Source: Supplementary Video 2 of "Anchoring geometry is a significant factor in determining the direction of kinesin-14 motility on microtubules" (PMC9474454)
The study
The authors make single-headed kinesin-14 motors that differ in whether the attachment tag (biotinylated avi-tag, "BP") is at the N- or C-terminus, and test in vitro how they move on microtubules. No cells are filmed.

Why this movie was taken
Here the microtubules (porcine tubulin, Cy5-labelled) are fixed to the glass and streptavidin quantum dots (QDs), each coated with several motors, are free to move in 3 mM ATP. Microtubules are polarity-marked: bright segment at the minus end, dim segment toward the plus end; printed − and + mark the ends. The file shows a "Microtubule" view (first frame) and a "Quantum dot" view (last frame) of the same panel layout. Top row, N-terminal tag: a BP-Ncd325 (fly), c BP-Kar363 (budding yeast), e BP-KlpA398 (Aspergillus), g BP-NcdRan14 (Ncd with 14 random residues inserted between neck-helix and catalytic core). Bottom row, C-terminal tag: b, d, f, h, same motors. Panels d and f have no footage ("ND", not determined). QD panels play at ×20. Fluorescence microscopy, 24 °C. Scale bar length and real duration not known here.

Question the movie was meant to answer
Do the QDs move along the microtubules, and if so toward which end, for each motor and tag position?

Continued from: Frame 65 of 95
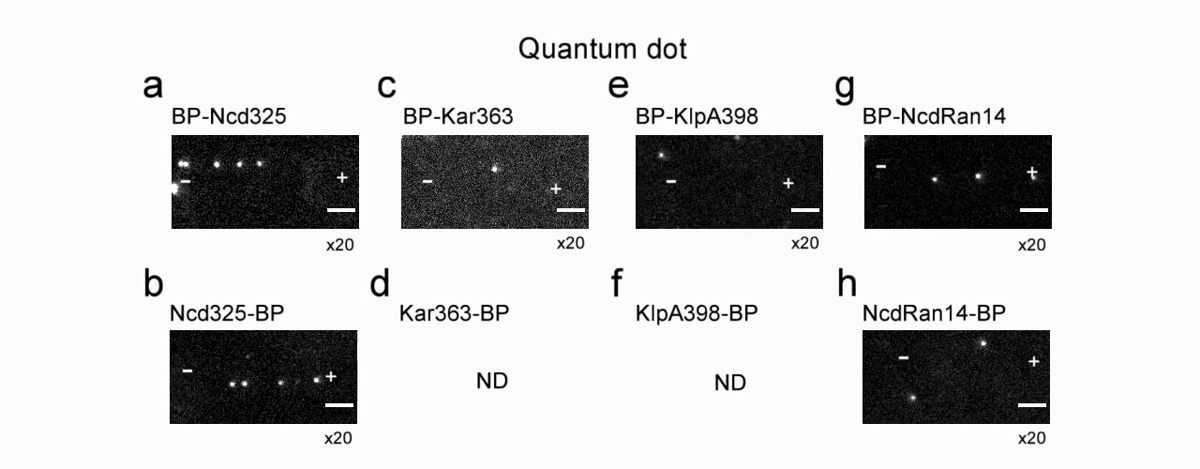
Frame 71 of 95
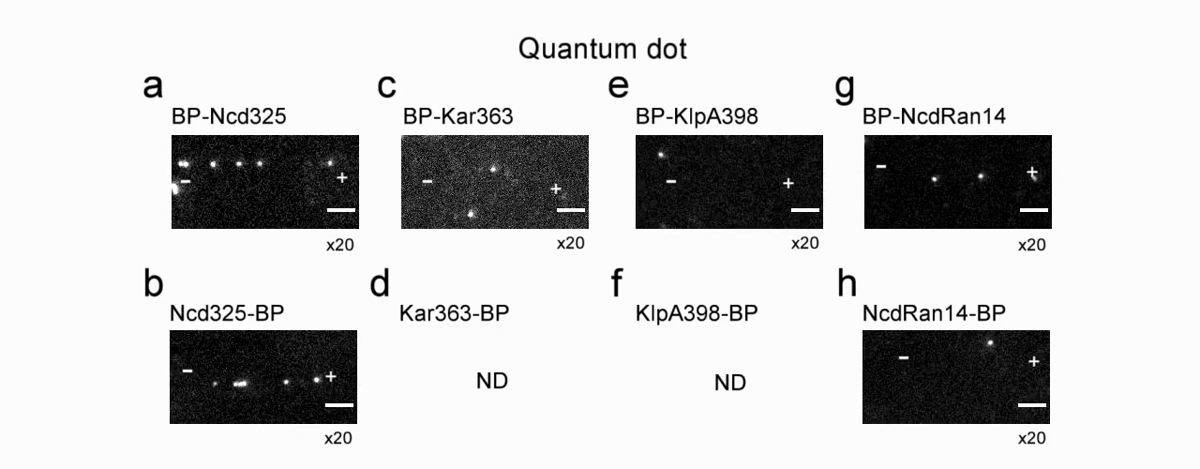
Core-driven transport continues in NcdRan14-BP, whose filament dot advances about a quarter of a scale bar plus-ward. The second dot moves a similar distance before vanishing, and it follows the line of the faint second microtubule, so its motors were probably stepping along that lattice. I cannot assign that filament's polarity.

Both Ncd tags keep their directions. Two Ncd325-BP dots advance roughly a sixth of a scale bar plus-ward; the trailing one closes on a stationary dot, and a third spot lights up between them in a single step, probably a landing. Another appears closer to the minus end. The BP-Ncd325 dot nearest the end pair moves about an eighth minus-ward, while its neighbours hold. A dot appears near its plus end and persists, probably a landing.

One BP-NcdRan14 dot shifts about a tenth plus-ward away from its fixed partner. This again hints that the insert removes minus-end bias, but fits weak diffusion too. BP-KlpA398 has no new transported dot, and its persistent stationary dot dims and recovers in place, as blinking would. BP-Kar363 barely moves.

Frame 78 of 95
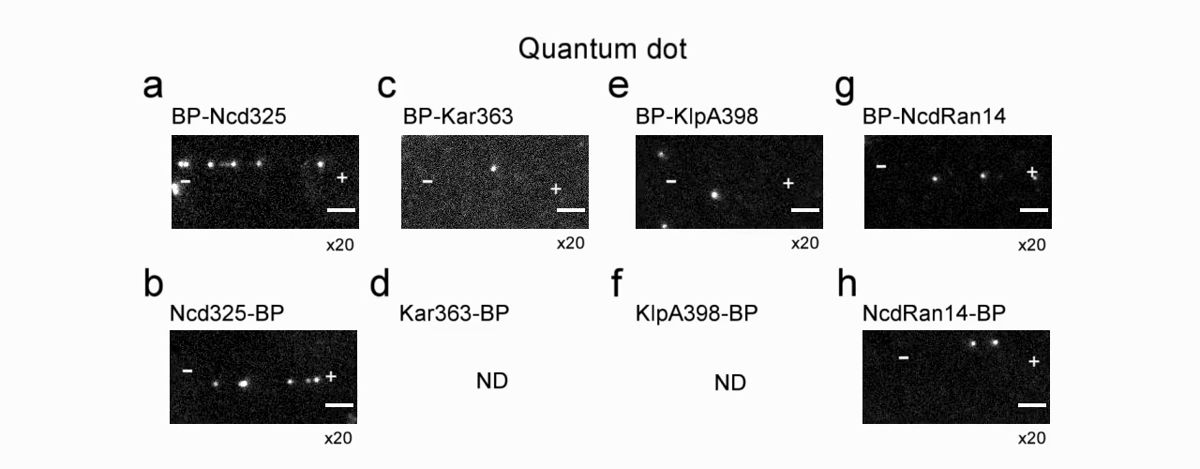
Neck-pulled Ncd keeps its minus-end bias, seen best mid-filament. One BP-Ncd325 dot advances about a fifth of the scale bar minus-ward and the one nearest the end pair about a tenth, while the end pair and a third mid-filament dot stay put.

The signal near the BP-Ncd325 plus end is harder to read. The dot that landed there edges about an eighth minus-ward, then a second spot lights up just ahead of it. Both are visible for one observation, after which only the new one remains, at a fixed place. One dot therefore probably replaces another, so only the first small shift can count as transport.

Core-pulled motors keep the opposite direction. The NcdRan14-BP dot moves about a sixth of a scale bar plus-ward; a second dot lands or switches on behind it and edges the same way. An isolated Ncd325-BP dot moves about a seventh plus-ward, while the trailing one merges optically with its stationary neighbour, so its progress is hard to follow. A further spot appears near the plus end.

One BP-NcdRan14 dot shifts barely plus-ward, leaving direction unsettled. BP-Kar363 makes no progress, while an off-filament dot there vanishes. A bright BP-KlpA398 dot appears only at the end, probably a landing, too recent to show movement.

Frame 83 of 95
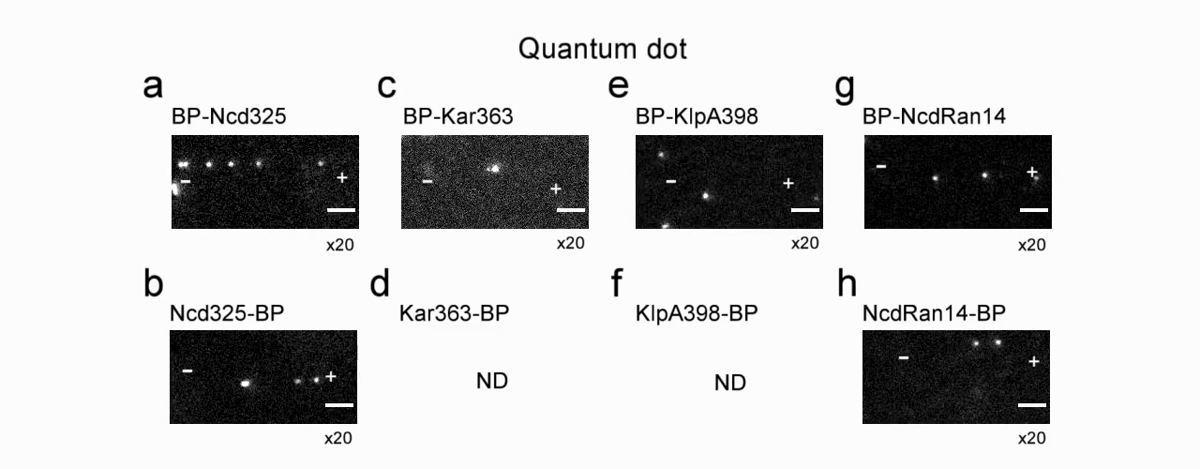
BP-KlpA398 motors again drive unmistakable minus-end-directed transport. The dot that I called too recent to judge moves minus-ward by about a third of the scale bar, without a clear reversal, while the off-filament dots stay put. A second dot moving the same way makes one unusual particle an unlikely explanation and supports the view that neck-pulled strokes carry a minus-end bias in this motor too.

Core-pulled Ncd325-BP shows the opposite: one dot near the plus end advances about a quarter of a scale bar toward it, while the bright mid-filament cluster barely shifts. The most minus-ward dot and one plus-end neighbour disappear, through release or blinking. Both NcdRan14-BP dots edge about a tenth plus-ward.

A mid-filament BP-Ncd325 dot creeps about a tenth minus-ward, and a faint one beside it is lost. BP-Kar363 brightens abruptly at the end, with a faint spot just minus-ward, probably landings rather than movement. BP-NcdRan14 remains unsettled.

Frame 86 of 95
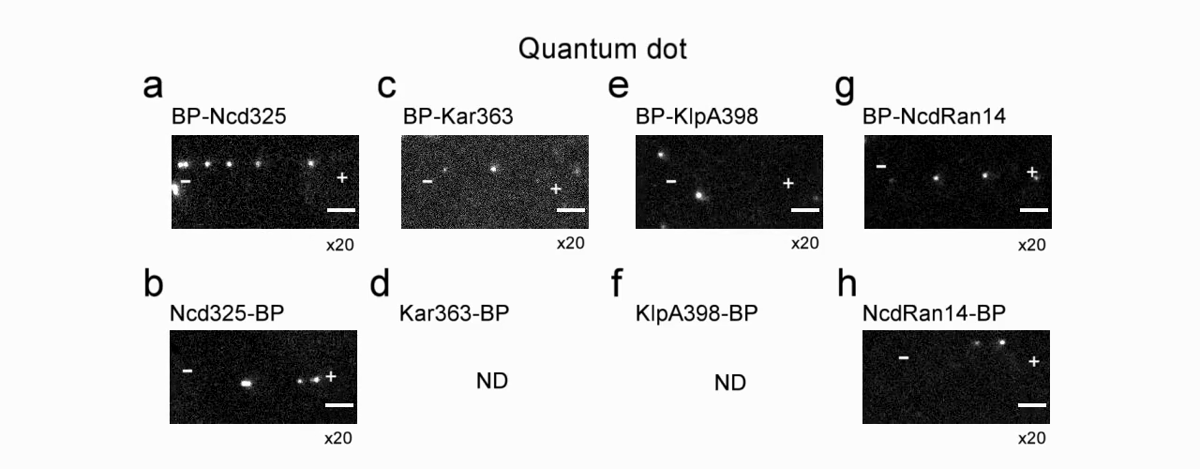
Steady minus-ended transport by neck-pulled KlpA continues. The BP-KlpA398 dot advances about a quarter of the scale bar toward the minus end while its off-filament neighbour stays put, as expected if several heads share the dot. The leading NcdRan14-BP dot moves roughly a sixth plus-ward, while the one behind it dims and barely moves.

In BP-Ncd325, the signal nearest the plus end lies about a third of a scale bar minus-ward, but all of that shift comes in one step, as the dot dims, before it brightens and holds. That may be a slip of weakly held heads, but one dot replacing another, as seems to have happened there before, is at least as likely, so I would not count it as transport.

The bright Ncd325-BP cluster lengthens along the filament, perhaps because merged dots are starting to emerge plus-ward of their stationary partner. BP-Kar363's sudden brightening reverses at once, so it was brief binding or blinking; its main dot stays put as a faint spot appears near the minus end. BP-NcdRan14's two dots also hold still, and a faint third appears minus-ward.

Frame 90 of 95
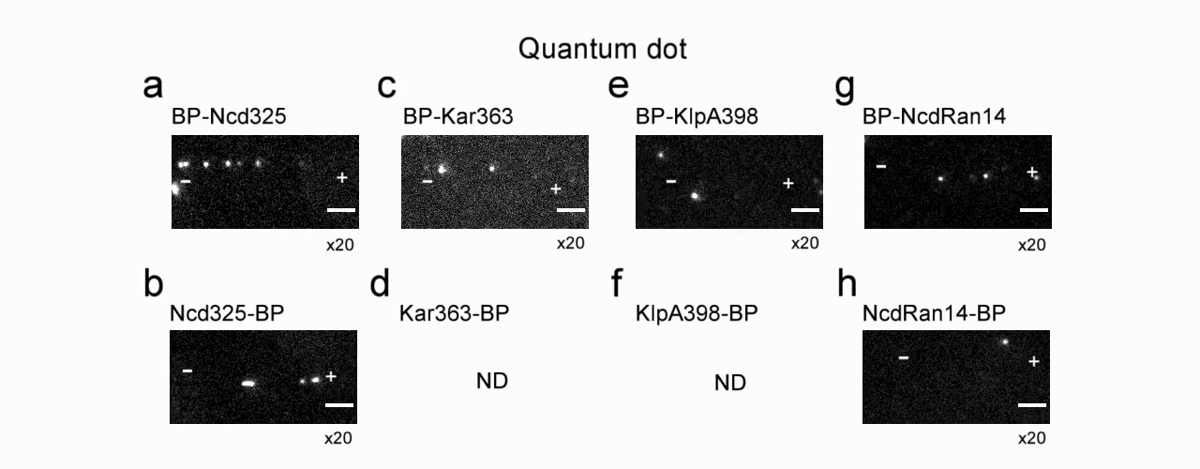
Heads on several dots now appear to let go while transport continues on others. BP-KlpA398 advances about another sixth of the scale bar minus-ward, as neck-pulled strokes should drive it. The leading NcdRan14-BP dot creeps roughly a tenth plus-ward, while its trailing neighbour disappears. The BP-Ncd325 dot nearest the plus end holds once more, then almost vanishes, leaving only a faint trace. Complete detachment of the shared heads would explain both losses, but so would blinking.

BP-Kar363 gains a bright dot near the minus end, slightly minus-ward of the earlier faint spot. It stays at one place, so it is probably a landing rather than transport, and the main dot barely moves.

One BP-NcdRan14 dot shifts about a sixth plus-ward in a single step, then holds, beside an almost stationary partner. This stop-start motion suits weak binding and a short slip at least as well as directed stepping. The Ncd325-BP cluster stretches only slightly further plus-ward, still without resolving by eye into separate dots.

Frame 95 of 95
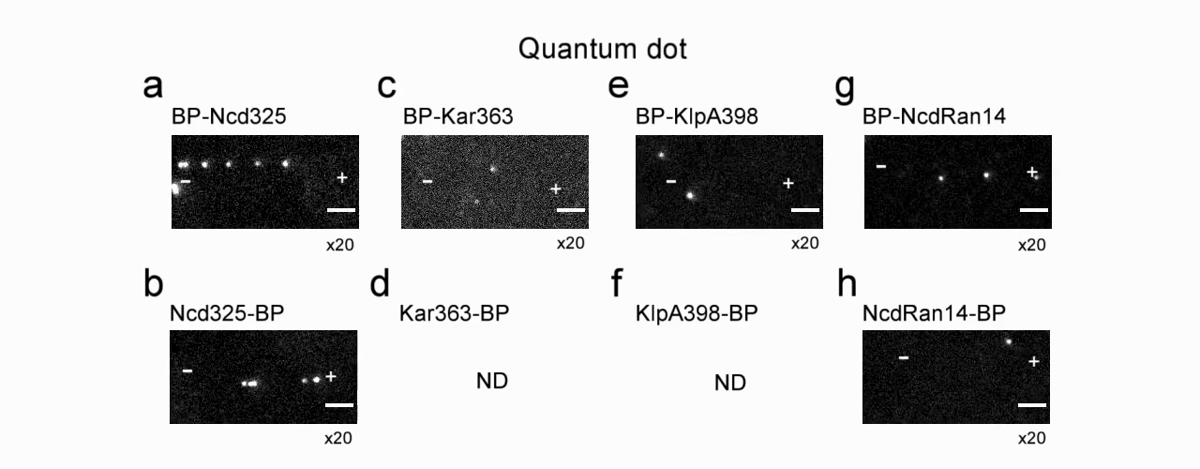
Tag position still sets direction where steady movement can be followed: the neck-pulled BP-KlpA398 dot advances about a sixth of the scale bar minus-ward, and the core-pulled NcdRan14-BP leader about an eighth plus-ward. The latter's trailing neighbour returns twice in roughly the same place between dark observations, so its loss, which I listed as possible detachment, was more likely blinking. Because it stays still while the leader advances, drift does not carry the leader.

The Ncd325-BP cluster separates into distinguishable spots: one at the stationary dot's place and an elongated signal, best explained by two dots, plus-ward of it. This supports slow plus-ward emergence of merged dots past a stationary one. A bright BP-Ncd325 dot appears well minus-ward of the earlier faint trace, then stays put, so it is probably a landing rather than transport. BP-Kar363 loses its minus-end dot abruptly without prior movement, while its main dot holds.

Both BP-NcdRan14 dots hardly move now, although a spot appears briefly beside one. Overall, the movie supports opposite directions for the Ncd tags and minus-ended KlpA. Kar363 and neck-pulled NcdRan14 show only small net shifts, minus-ward and plus-ward respectively, so their directions remain tentative.

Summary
Several single-headed kinesin-14 motors share each quantum dot. No head can walk hand-over-hand, but one head probably keeps the dot attached while another lets go, so small ATP-driven strokes add up to slow transport. Real times are unknown, so I give frame numbers. The polarity-marked microtubules appear in frames 1–20 and bound dots from frame 21. By frame 31, dots move in opposite directions for the two Ncd tags. Between frames 25 and 95, one neck-pulled BP-Ncd325 dot travels about 1.2 scale bars toward the minus end, while core-pulled NcdRan14-BP travels about two toward the plus end. Ncd325-BP dots move plus-ward in short bouts before frame 50, then steadily; one covers about 1.2 bars by frame 95. BP-KlpA398 dots move minus-ward whenever they can be followed: slightly in 21–25 and 61–64, and far in 27–52 and 78–95. BP-Kar363 moves roughly a quarter of a bar minus-ward, nearly all between frames 47 and 55. The two surviving BP-NcdRan14 dots end about 0.4 and 0.6 of a bar plus-ward. Some dots never move. Others appear or vanish, through binding, release or blinking.

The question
Mostly answered. The dots do move. Minus-end motion is clear for BP-Ncd325 (25–95) and BP-KlpA398 (27–52, 78–95), where other dots stay fixed. Plus-end motion is clear for NcdRan14-BP (25–95) and Ncd325-BP (39–45, 50–95). Tag position therefore reverses direction for Ncd. I favour minus-end motion for BP-Kar363, because a faint dot on the same filament shifts slightly the other way while the main dot moves, but this is one dot and one short shift. I favour plus-end motion for BP-NcdRan14. That sample drifts slightly, but its dots shift by different amounts, while one near the plus end moves only about an eighth of a bar, so drift is not enough. Much of one dot's gain is a single jump, and a third dot slipped minus-ward before vanishing, so diffusion still contributes. Kar363-BP and KlpA398-BP were not filmed here. In the same paper's gliding movie, microtubules pulled by both these motors and by both NcdRan14 tags lead with their minus ends, meaning plus-end-directed motors. In other work, mutating the head–tail junction also made a kinesin-14 plus-ended (PMC2922096). The reversal supports neck-driven minus-end bias but does not show the neck moving.

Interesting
1. Ncd dots stay at the end their motors move toward: a BP-Ncd325 pair at the minus end and an Ncd325-BP dot near the plus end. Motors may hold on at lattice ends, or these dots may be stuck. Low confidence, because neither arrival was seen. Test: film arrivals, measure end dwell times, then wash in ADP.

2. Ncd325-BP dots seem to pass a stationary one. From about frame 67, two moving dots lie on its minus side; by frame 95 the cluster is best explained by two dots on its plus side, as expected if they kept the same slow pace. The team of heads may sidestep onto other protofilaments. Moderate confidence, since identities could have swapped. Test: two-colour dots, three-dimensional tracking, or known roadblocks.

3. BP-KlpA398 covers about 0.9 of a bar in frames 78–95, roughly four times more than the BP-Ncd325 dots that creep steadily. KlpA may cycle faster or take a larger stroke, or its dots may carry more active heads. Moderate confidence in the difference, low in its cause. Test: vary motors per dot, measure ATPase rates, and measure single-head strokes in an optical trap.

